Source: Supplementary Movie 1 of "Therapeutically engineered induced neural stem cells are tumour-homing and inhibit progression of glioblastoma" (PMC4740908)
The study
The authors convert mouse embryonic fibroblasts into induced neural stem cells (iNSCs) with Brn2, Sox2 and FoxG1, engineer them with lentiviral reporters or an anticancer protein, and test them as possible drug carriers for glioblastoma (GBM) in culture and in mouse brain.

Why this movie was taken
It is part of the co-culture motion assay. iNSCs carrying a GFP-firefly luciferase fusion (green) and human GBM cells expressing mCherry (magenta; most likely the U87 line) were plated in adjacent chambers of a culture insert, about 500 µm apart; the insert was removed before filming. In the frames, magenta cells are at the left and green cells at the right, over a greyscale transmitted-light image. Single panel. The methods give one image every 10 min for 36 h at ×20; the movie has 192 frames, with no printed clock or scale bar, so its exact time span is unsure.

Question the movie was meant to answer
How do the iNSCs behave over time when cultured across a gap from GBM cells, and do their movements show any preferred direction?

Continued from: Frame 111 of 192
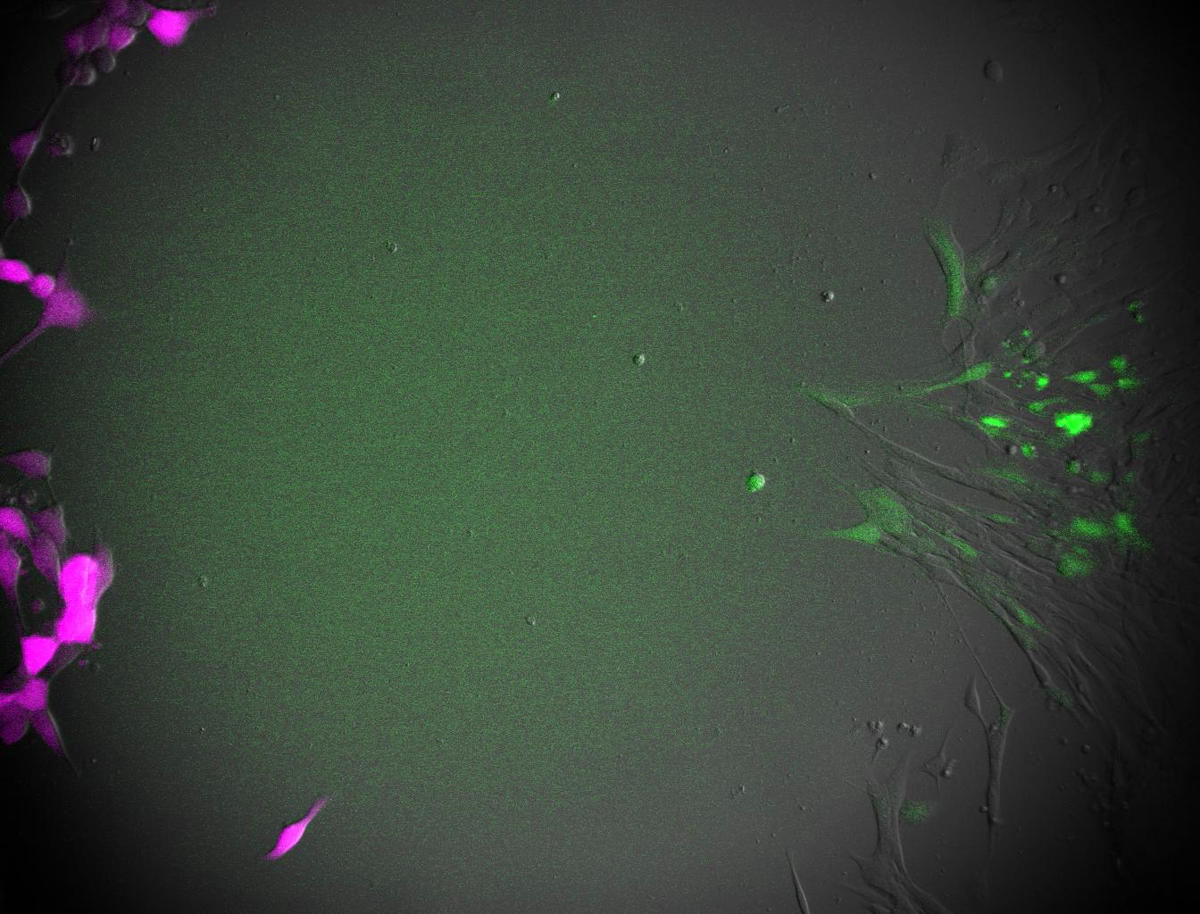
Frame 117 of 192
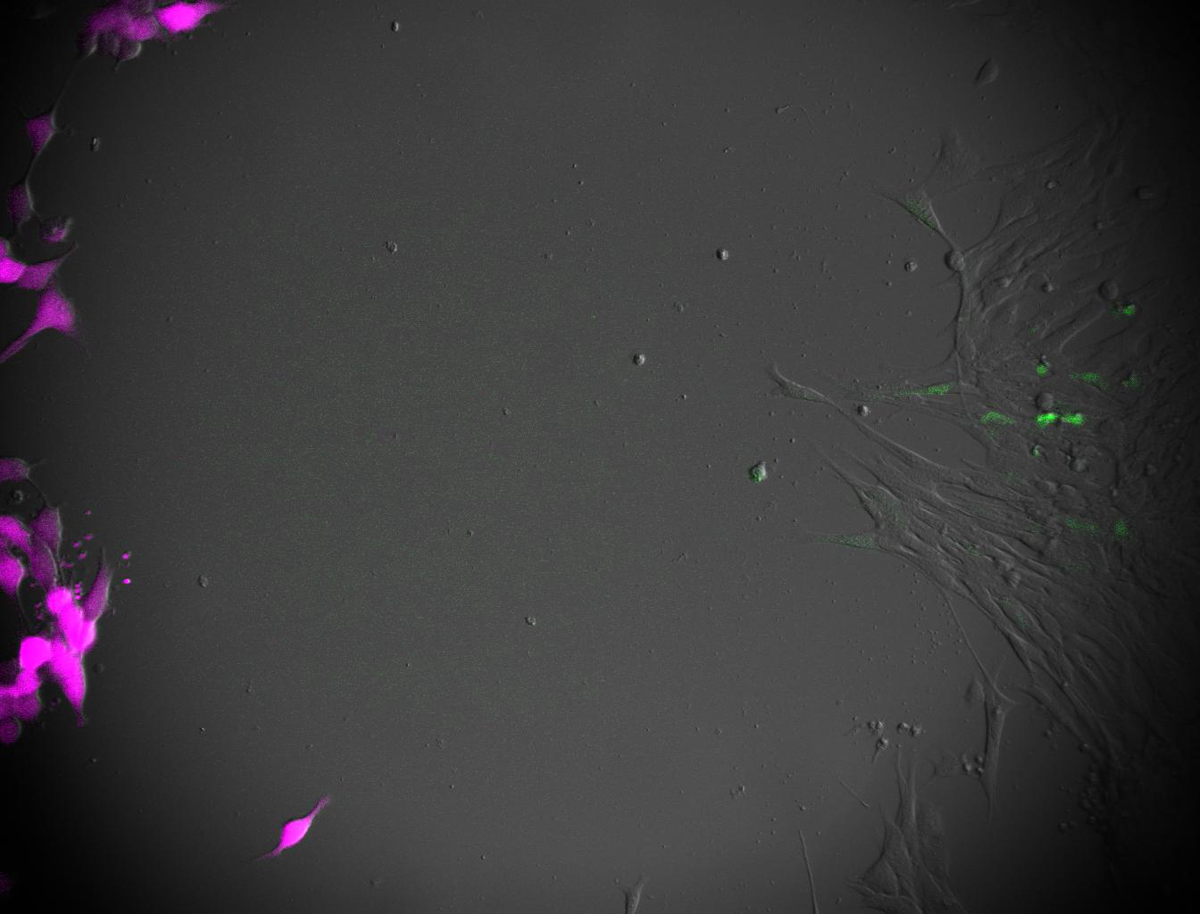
The iNSC edge gains some ground here, while a bright GBM mass draws back from part of its footprint. The leading iNSC tip creeps gapward over several frames and broadens into a small fork, probably through actin-driven protrusion, as spindle cells below extend thin processes. The branched cell, which had folded into a curved spindle, reopens as a wedge with a new gapward arm but keeps a long tether to the sheet, so that folding was temporary. The lower branched cell shifts slightly backward, and the rounded former leading spindle stays put.

The GBM mass moves down and back, so the stability I described was brief. mCherry-positive specks appear in rows behind it and near protrusion tips. Breaking retraction fibres would explain this, though blebbing from a damaged cell is possible. A dimmer spindle-shaped neighbour now stands out beside it, and a rounded cell above respreads. The lone cell does not advance.

GFP falls with the background. The tip's gain is real but local, and open space still explains it without attraction.

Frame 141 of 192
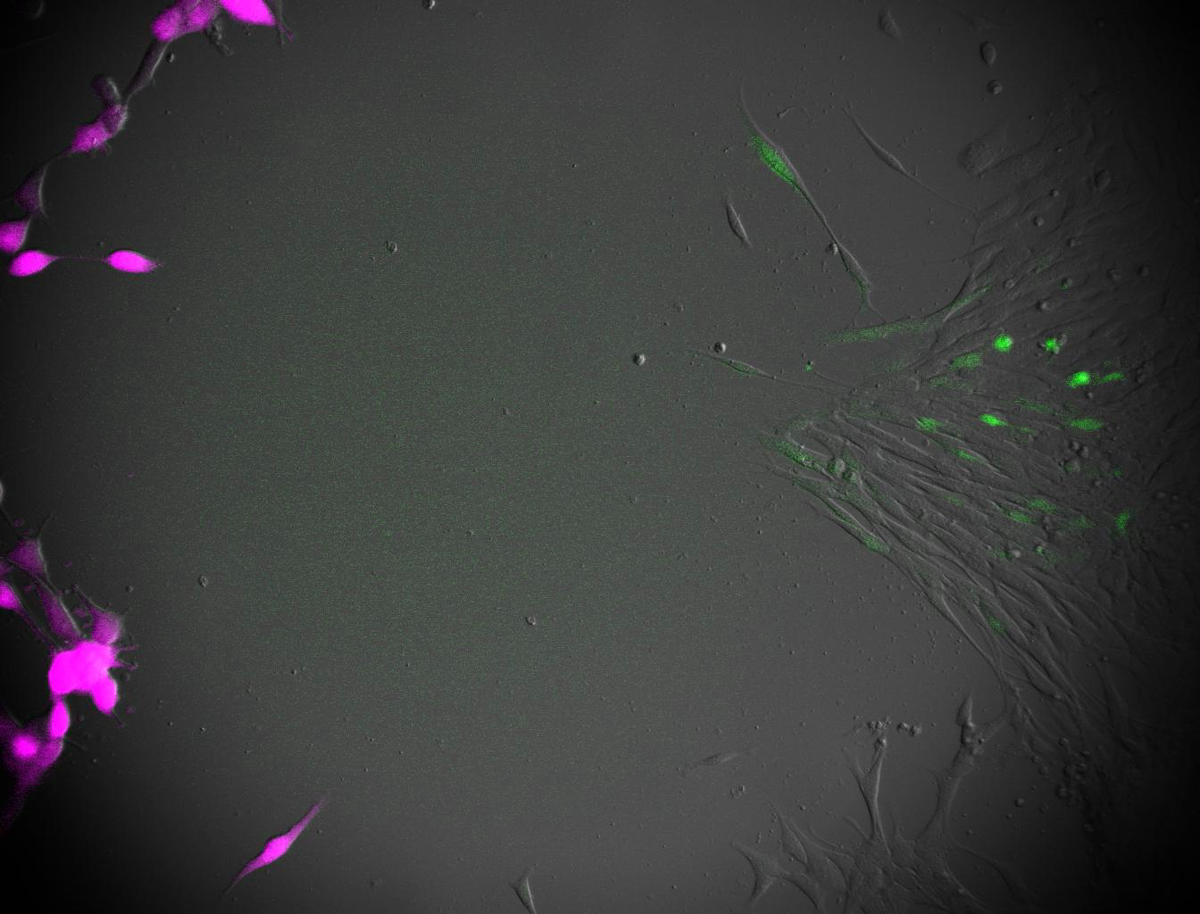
The iNSC front makes its clearest gapward gain so far. The branched cell first remodels in place into a long spindle, then crawls well into the gap late in the interval, stretching its tether and freeing most of it from the sheet. Polarisation behind one dominant leading process, followed by rear release, would explain that speed-up. Below it, aligned iNSCs push forward as a blunt wedge, and proliferation feeds the same edge: a GFP-positive cell there pulls in its gapward process, becomes spherical and is replaced by two touching round bodies, probably a division. The old leading tip swings aside and probably breaks free as the small unlabelled spindle now ahead. The rounded former leading spindle shifts back slightly, is met by the front's tip and stays within it as a bright, refractile body. It was therefore taken into the front, though respreading and engulfment cannot be told apart.

Among GBM cells, an upper cell also crawls gapward, trailing a fine strand to its neighbour, while another withdraws. A rounded cell leaves the bright mass, becomes speckled and disappears, by detachment or death. The lone cell slips slightly back.

The iNSCs' gapward bias is stronger, but without a tumour-free edge, open space and crowding explain it as well as attraction.

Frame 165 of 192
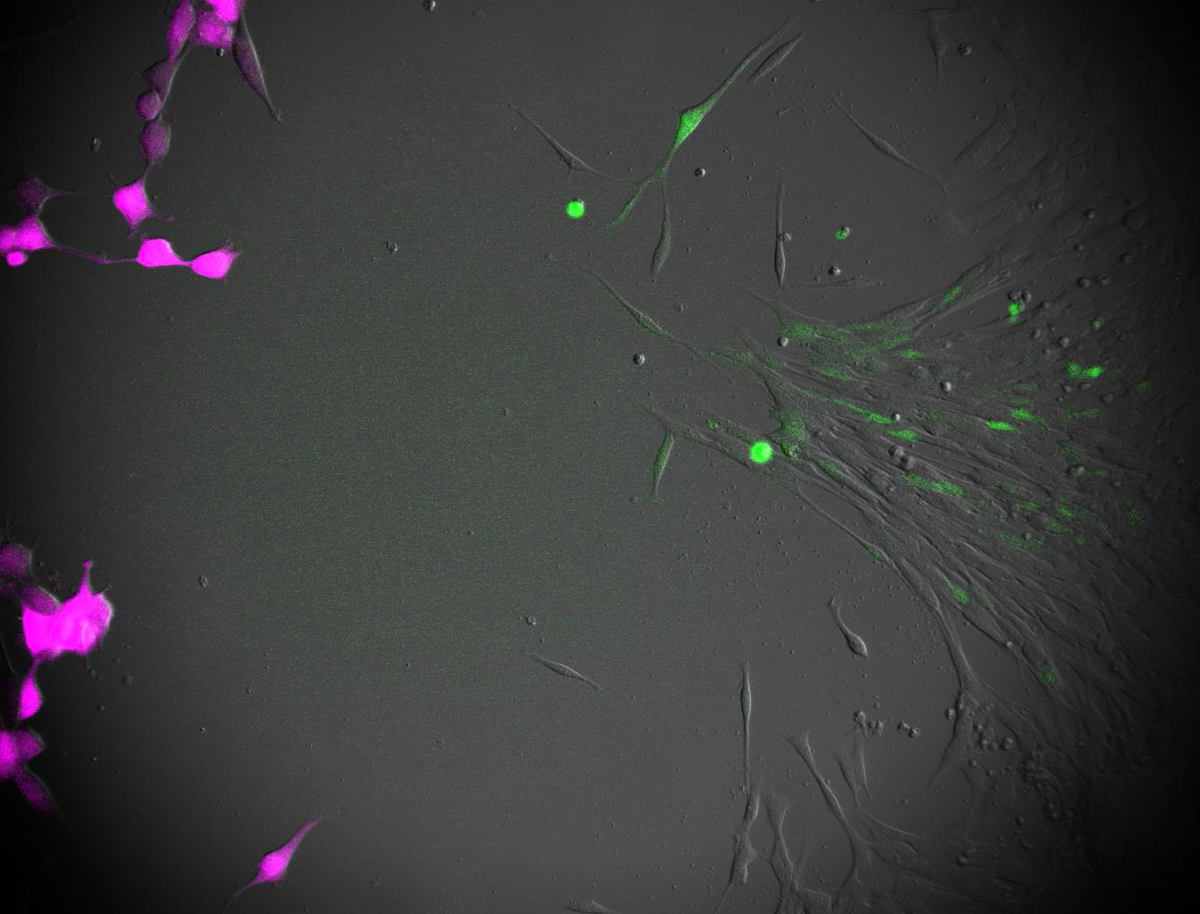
The iNSCs now disperse from their front into the gap, helped by leaders breaking away. The small unlabelled spindle ahead of the branched cell travels most persistently, slowing near the end. The branched GFP-positive cell frees its tether early, gains ground, then stretches an oblique two-ended spindle and nearly stalls, as if rival protrusions pull against each other. Another GFP-positive cell breaks out of the wedge, then turns along the front. Spindles farther along enter obliquely.

A rounded GFP-positive cell overtakes these crawlers without a visible leading process, so it is probably drifting or barely attached and should not count as homing. Other bright round bodies appear or vanish abruptly.

The GBM cells advance too: the strand-linked upper pair crawls gapward, its rear cell catching up, while the lower bright mass folds over its neighbour and the lone cell stays put. iNSC bias toward the gap strengthens, but mixed headings and advance from both sides still fit open-space dispersal as well as attraction.

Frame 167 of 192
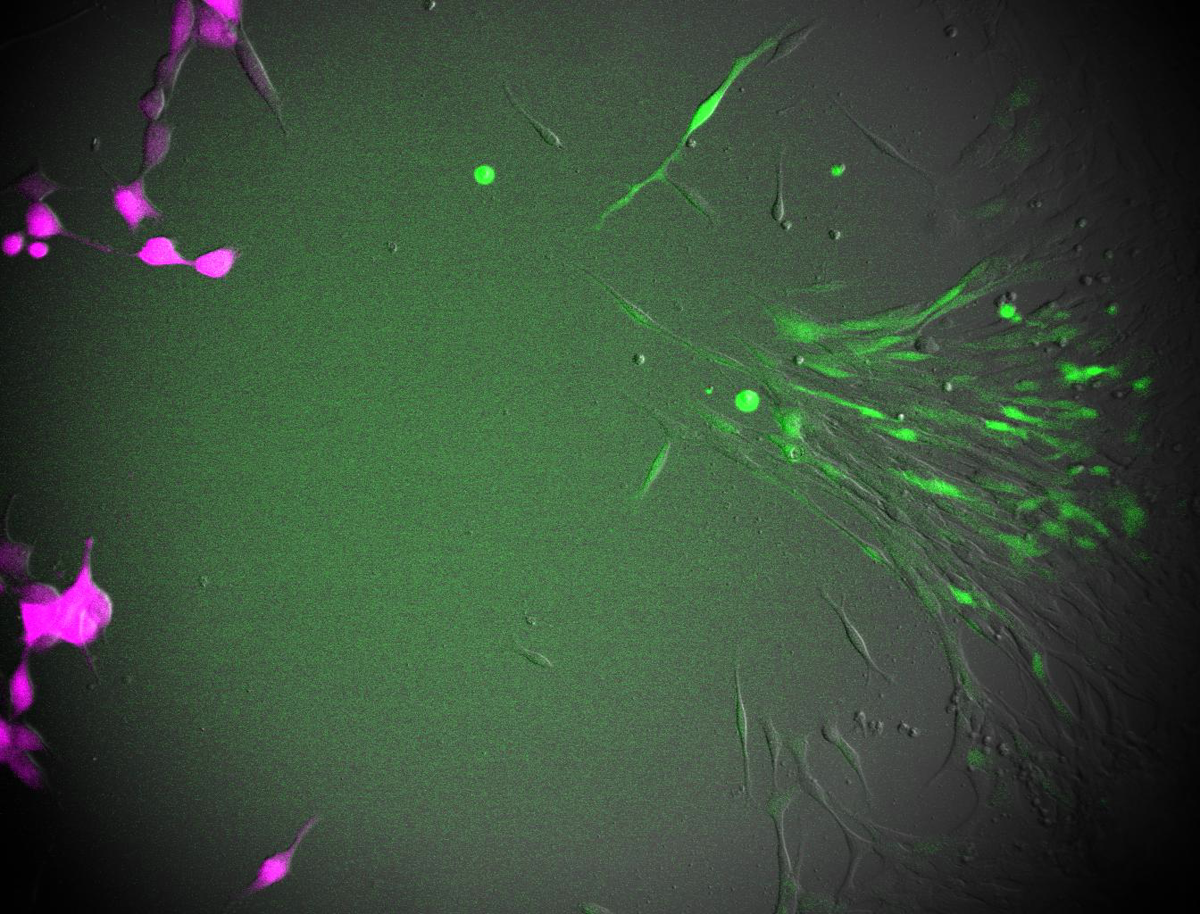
The most advanced GFP-positive body is being carried, not crawling. It covers far more ground in two steps than any attached iNSC, stays spherical and changes heading, while two other round GFP-positive bodies shift mostly along the front at uneven speeds. Local fluid motion acting on loosely held cells would explain this, strengthening the case against counting it as homing.

Attached iNSCs instead adjust their grip. The small unlabelled leader and a lower spindle pull in their rear ends and gain slight ground, as expected when trailing adhesions release. The branched cell's body slides back as its gapward arm thickens and reaches a little farther, so protrusion and body movement are uncoupled; a neighbouring spindle swings its free end away from the tumour. Brighter GFP matches the brighter gap, so it is not induction.

The upper GBM pair holds while its rear strand thins. Behind it, two small round bodies now lie where one was distinct, by separation or possibly division. The lower mass extends a fine process, and the lone cell stays put. Attraction gains no support.

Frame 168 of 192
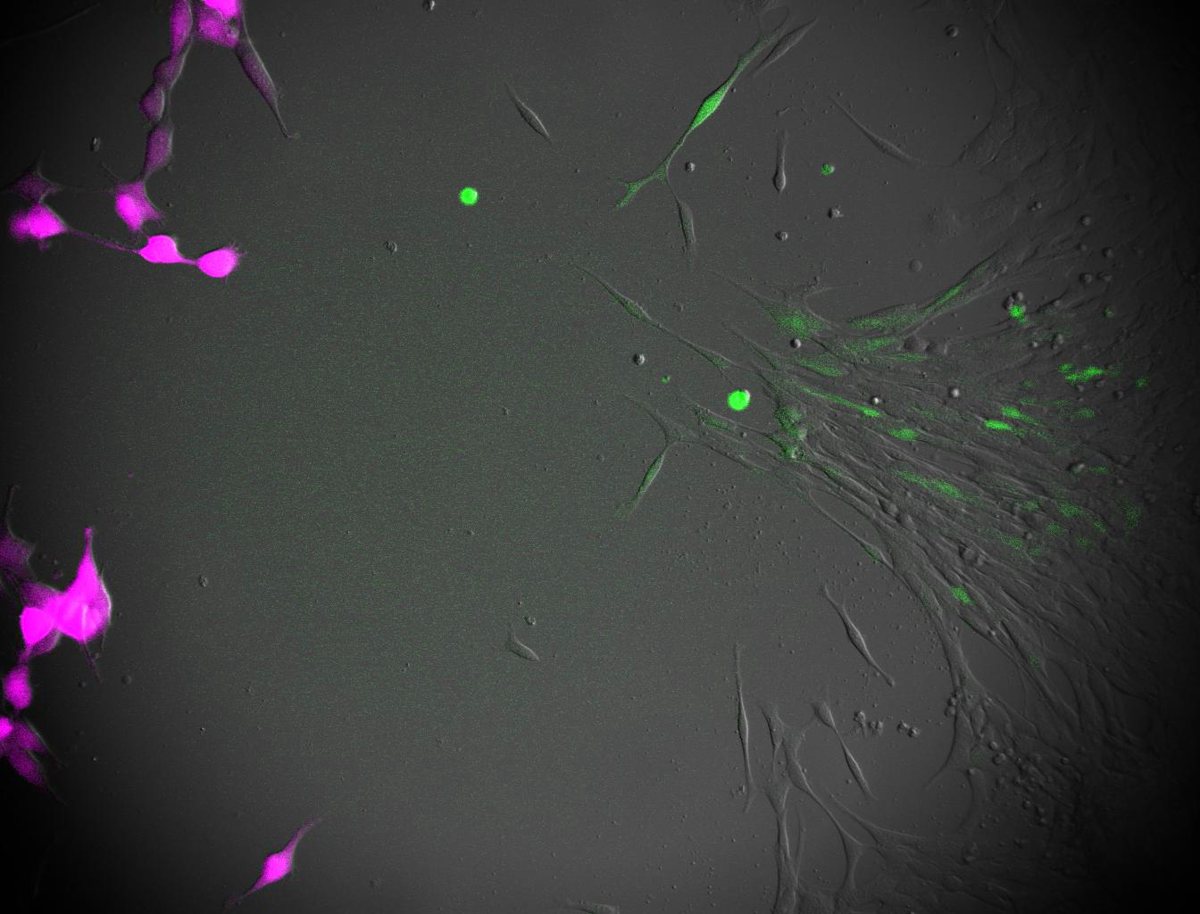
The leading iNSCs are moving their bodies and shortening their processes more than they are gaining new ground. The small unlabelled leader slides its body toward a nearly fixed front tip as its rear shortens, as expected when actomyosin pulls against a held adhesion. The lower spindle also slips slightly gapward, but bends a new process along the gap, so it is turning. The branched cell partly withdraws the gapward arm it had just extended, while its neighbour swings its free end back, so neither earlier change persisted. Another GFP-positive spindle broadens its tip obliquely.

The most advanced round GFP-positive body drifts on without spreading, still consistent with passive transport. GFP falls with the background, so reporter loss is not shown.

Among the GBM cells, the two small round bodies are no longer distinct beside a now broader neighbour; overlap or merging outlines is likelier than completed division, though detachment is possible. That neighbour's process now reaches the upper pair. The lower mass narrows into separate lobes, and the lone cell stays put. Attraction gains no support.

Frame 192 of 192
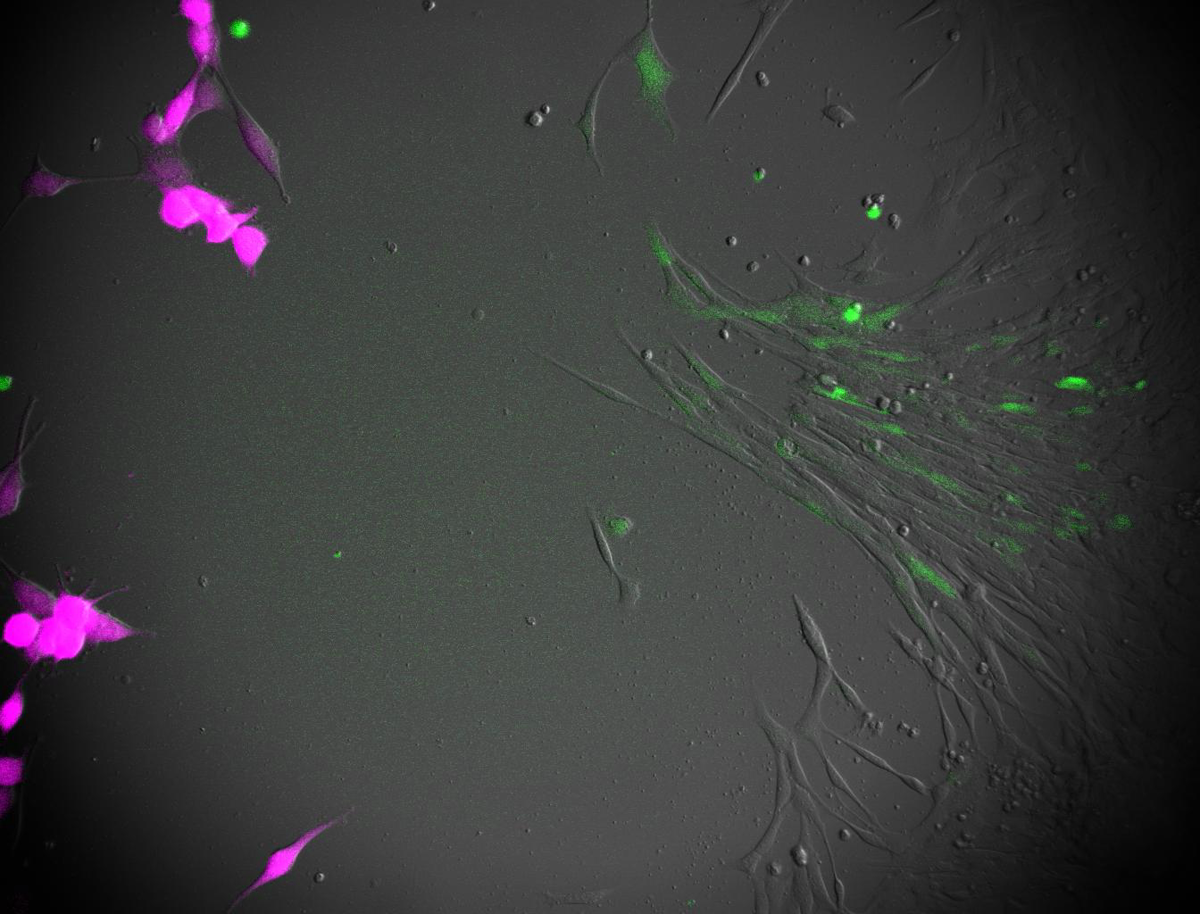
By the end, no attached iNSC has reached the tumour. Only loose cells cross the gap: two round GFP-positive bodies reach the upper GBM colony without spreading. One stalls for a few frames beside the upper cluster, then moves on past it, so contact did not hold it. Brief snagging of a drifting cell explains this better than homing, which should end in attachment.

The crawling leaders lose direction. The small unlabelled leader stops early, rounds up, briefly respreads, then rounds again with stubby blebs, so failing adhesion or death is likely; the small body beside it at the end drifts in and is not a daughter. The lower spindle turns back toward its own sheet, and the branched cell travels mainly along the gap before broadening. The aligned iNSCs behind them still push slender tips forward, consistent with crowding and contact guidance, but the front as a whole gains little.

The upper GBM chain contracts into a tight cluster as its bright rear cell is drawn forward along its strand, leaving a thin thread to a dim cell behind. The lower mass withdraws its tall process and later points a new one gapward, while the lone cell stays put.

The iNSCs show a collective bias into open space, but individual headings vary. This movie alone does not establish attraction; a tumour-free edge is needed for comparison.

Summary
Two populations facing a freed gap crawl using actin protrusion, integrin adhesion and rear release. Assuming 10 min per frame, loosely spread GBM cells first flatten into colonies (by frame 25, ~4 h), while the iNSC sheet frays into exploring spindles. Until about frame 105 (~17 h), lone iNSC leaders probe, turn back or rejoin the edge, so net gain is modest. The lone GBM cell crawls gapward until about frame 80, then stalls and slips back. Turnover runs throughout: probable iNSC divisions appear around frames 16–17, 106–107 and 120–122, probable GBM divisions around frames 59–61, 69–73 and 93–95, and a GBM cell blebs and fragments at frames 66–70. From frame 117 to 165 (~19–27 h), aligned iNSCs push out as a connected stream and leaders break free; the front then gains little. By frame 192 (~32 h), the iNSC front has crossed roughly half the gap, and an upper GBM cluster has also advanced and contracted, but no attached iNSC has reached the tumour. Several round GFP-positive bodies cross, probably by drift; one pauses beside GBM cells, then leaves unspread. GFP swings usually follow the empty background, so they do not show changing expression.

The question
Partly answered. The iNSCs move collectively into the gap, toward the GBM side, and farther than most GBM cells: compare frames 1, 117 and 192, with the clearest gains across frames 117–165. Individual headings vary. The scout gained ground in one burst (frames 33–41), then ran along the front and turned back (frames 41–67), the branched cell and other leaders travelled along the gap or reversed (frames 165–192), and many spindles point obliquely. The population therefore has a preferred direction, but the movie cannot show that GBM cells cause it. In other work, neuralised mouse stem cells migrated selectively toward glioma-conditioned medium [PMC1397869], while free space alone was sufficient to move the leading edge of an epithelial sheet [PMC3167843]. Open space, crowding, alignment and proliferation could all produce the bias here, and GBM cells enter the gap too. A tumour-free gap and cell-by-cell tracks are needed.

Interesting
Spindle iNSCs at the edge already lie obliquely in frame 1, and the later stream keeps much of that slant. Inherited alignment and contact guidance may steer advance more than tumour signals do. I am moderately sure. Plating iNSCs on patterned substrates at different angles to the GBM edge, with and without tumour cells, would test this.

Attached groups gain ground more consistently than breakaway leaders, which often turn or stall. Cell contacts may stabilise polarity, though crowding, helped by division at the edge, could suffice. I am moderately sure of the pattern and unsure of the cause. N-cadherin blockade, a proliferation block and tracking at several densities would separate these.

A contracting GBM mass leaves rows of mCherry-positive specks (frames 113–117). They could be broken retraction fibres, migrasomes, which form by local swelling of such fibres [PMC9950420], or blebs from a damaged cell. I am confident they appear and unsure what they are. Membrane labelling, tetraspanin-4 imaging and a caspase reporter would distinguish them, and iNSC uptake could then be checked.

